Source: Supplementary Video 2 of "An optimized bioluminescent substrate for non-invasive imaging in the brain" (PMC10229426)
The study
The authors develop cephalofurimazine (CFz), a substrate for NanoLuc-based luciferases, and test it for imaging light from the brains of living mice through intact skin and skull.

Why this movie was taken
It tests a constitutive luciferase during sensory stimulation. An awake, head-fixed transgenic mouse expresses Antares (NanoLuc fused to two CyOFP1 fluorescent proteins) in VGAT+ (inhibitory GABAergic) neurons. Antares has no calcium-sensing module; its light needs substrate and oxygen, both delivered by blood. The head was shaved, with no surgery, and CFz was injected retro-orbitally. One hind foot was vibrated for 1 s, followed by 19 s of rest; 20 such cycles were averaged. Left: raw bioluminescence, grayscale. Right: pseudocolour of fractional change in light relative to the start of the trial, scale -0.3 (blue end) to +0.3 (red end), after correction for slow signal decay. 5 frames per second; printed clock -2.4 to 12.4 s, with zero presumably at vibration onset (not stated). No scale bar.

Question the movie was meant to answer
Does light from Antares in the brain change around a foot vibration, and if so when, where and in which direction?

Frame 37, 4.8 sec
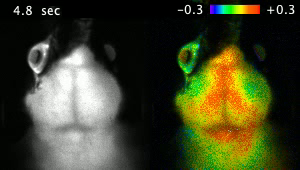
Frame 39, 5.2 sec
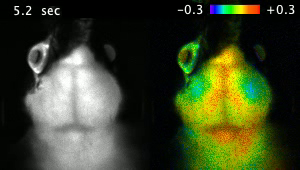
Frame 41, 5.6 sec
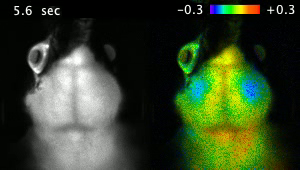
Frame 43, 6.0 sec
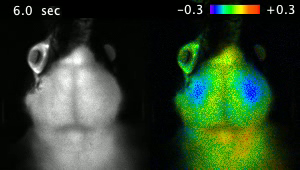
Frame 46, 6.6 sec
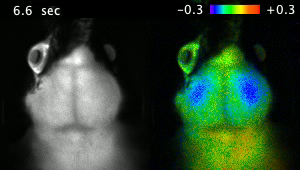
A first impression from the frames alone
Front-lateral patches gain least, then dip first and deepest. Seen: while medial cortex reaches about +0.25, the front-lateral patches stay lowest. They drop below baseline by 4.6-4.8 s while the midline is still strongly positive. By 5.6-6.8 s they are rounded foci at about -0.2, and they fade by about 9 s. Known: Antares has no calcium sensor, and some frontal areas lose blood flow during locomotion in other mice. Inference: this could be a regional negative haemodynamic response, a mismatch in which oxygen use outlasts flow, lingering absorbing blood, or temporal muscle working during chewing or whisking after the stimulus. The rounded, paired form and its early sign reversal are not explained by a single brain-wide supply curve. The earlier notes say a companion recording repeats it, which makes a quirk of one animal less likely.

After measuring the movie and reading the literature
Paired brain spots dim before everything else
After a brief foot vibration, light from the brain rises and then two mirror-image spots on its sides fall about 20% below their starting level while the middle is still bright; this is seen in three of the four awake mice the paper shows as images, and its cause has not been tested.

The cause of this pattern cannot be tested with the files available: there is no record of blood, oxygen, jaw muscle or face, and each map is one mouse. What can be shown is the pattern.

After a 1-s foot vibration, light from the Vgat-Antares brain rises over the whole cortex and then undershoots. Two lateral patches rise by only about 0.11, fall below baseline at 4.6-4.8 s while the midline stays positive until 6.0 s, and reach -0.19 and -0.22 at 6.4 s. The rest bottoms out near 9 s at about -0.09. Raw and pseudocolour panels agree, the brain image moves less than 0.3 px, and no focus pixel is saturated during the dip (15, 36). Two details of the first reading soften: about a quarter of brain pixels gain even less, and the left focus is only in the lowest 3% (15).

The pattern appears in 2 of 2 stimulated movies; in the CaMBI110 mouse the patches cross zero at 3.0-3.2 s and reach -0.22 and -0.25 (14). Among animals shown as images it is in 3 of 4 awake mice, including one with the unrelated AkaLuc (16). It is not visible in the displayed CaMKIIa-Antares frames, which skip 5-6.5 s (17), nor in the anaesthetised recording, where the whole response is small (18). It recurs but is not universal.

Undershoot exceeds peak at the foci but not in posterior cortex (14), and a second spatial component carries 11-13% of the variance (15), so one supply curve is not enough. That part of the first interpretation holds; the choice among causes is open. I narrowly favour a local negative supply response (0.40). Nearest known is an HbT decrease anterior to the whisker area 4-14 s after whisker stimulation (31, 38); frontal flow can also fall with locomotion (32). Temporal muscle or scalp is close behind (0.33): three of four measured foci lie on the lateral brightness slope, and the difference from posterior cortex begins within 1 s, early for blood flow (15); human temporal muscle produces large optical artefacts (33). Against muscle, the main left focus lies on the brightest lateral cortex (15). Absorbing blood (0.17) is weakened by the AkaLuc mouse, judged by eye. The 'frontal' label is doubtful; landmarks suggest lateral sensorimotor cortex, without a scale bar.

The source paper pictures the foci in Fig. 4c and Extended Data Fig. 9c, but plots cortical means and does not discuss them in the passages read (7, 8, 9, 12). What is new is the measured, mirror-symmetric dip in luciferase light; its origin, brain or muscle, is for simultaneous EMG and haemoglobin imaging to settle.

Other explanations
1. Temporal muscle or scalp changing thickness, tension or blood content during chewing, whisking or startle (0.33). For: paired, rounded, lateral, AP-elongated; 3 of 4 measured foci on the lateral slope (15); early onset of the difference (15); in CaMBI110 the neck-region deviation peaks at 4.4 s (36), near the focus residual minimum at 4.2-4.6 s (15), although that region includes cerebellar light; human temporal muscle gives large slow optical artefacts (PMC5605559) and its oxygenation and blood volume rise in stress (PMC10954966). Against: left focus of the main movie on the bright plateau (15); main-movie neck deviation largest near 2 s and small by 6 s (36); not visible in displayed CaMKIIa-Antares frames (17). Not excluded; its decisive tests (EMG, relaxation, muscle reflected) cannot be run.
2. Local rise in absorbing blood dimming about 590-nm light (0.17). For: haemoglobin absorbs Antares light strongly (established knowledge). Against: the pair is visible in 1 AkaLuc mouse, whose light is redder (16); depth there was judged by eye, not measured, and deoxygenated blood remains possible.
3. Local calcium change or neuronal silencing as direct cause (0.03). Against: Antares and AkaLuc are not calcium sensors. The CaMBI110 early peak is lower at the foci (+0.10 against +0.25 midline, 14), which could mean weaker activity or optical dilution.
4. Motion, saturation, display scaling or decay correction (0.02); the correction divides each frame by one smoothed mean value (8), which cannot create a spatial pattern.
5. Mixed or other (0.05).

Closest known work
Nearest: PMC9010417 (passages opened): with least locomotion, 2-s whisker stimulation gives an HbT decrease anterior to the whisker area, dominating 4-14 s. Same: delayed local decrease, similar region and time window. Differs: one hemisphere, thinned-skull haemoglobin imaging, whisker stimulus.
PMC6893036 (passages opened, 32): locomotion raises blood volume in limb cortex but gives no change or a small decrease in frontal cortex. Same: region-specific negative flow in awake mice. Differs: locomotion, reflectance, small effect, frontal oxygen rises.
PMC11931294 (passages opened, 39): early HbT fall in draining and meningeal veins; earlier and in veins.
PMC12221400 (passages opened, 30; review): bioluminescence follows tissue oxygen, with micro-scale hypoxic pockets; no paired stimulus-locked dips.
PMC5605559 (33) and PMC10954966 (35), passages opened: human temporal-muscle optical signals; support the rival.
PMC12791009 (passages opened, 34): notes haemodynamic contamination of bioluminescent calcium indicators.
PMC11209646: search listing only (37).
Left as new: a bilateral, mirror-symmetric, stimulus-locked dip of about 20% in luciferase light through intact skin, quantified in 2 movies.

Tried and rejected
Rejected: rigid head motion, saturation during the dip, frame repetition, pseudocolour error, decay correction; one scaled or shifted brain-wide curve (14, 15); quirk of one animal (14, 16); calcium-sensor effect. Weakened only: absorption by oxygenated blood. Not excluded: muscle or scalp. Tests that could not be run: single trials, other mice of each group, EMG or face, haemoglobin or oxygen, atlas registration, the 5-6.5 s frames of CaMKIIa-Antares. Ten searches (19-21, 24-29, 37) listed no earlier report of paired lateral bioluminescence dips, which is not proof of absence.

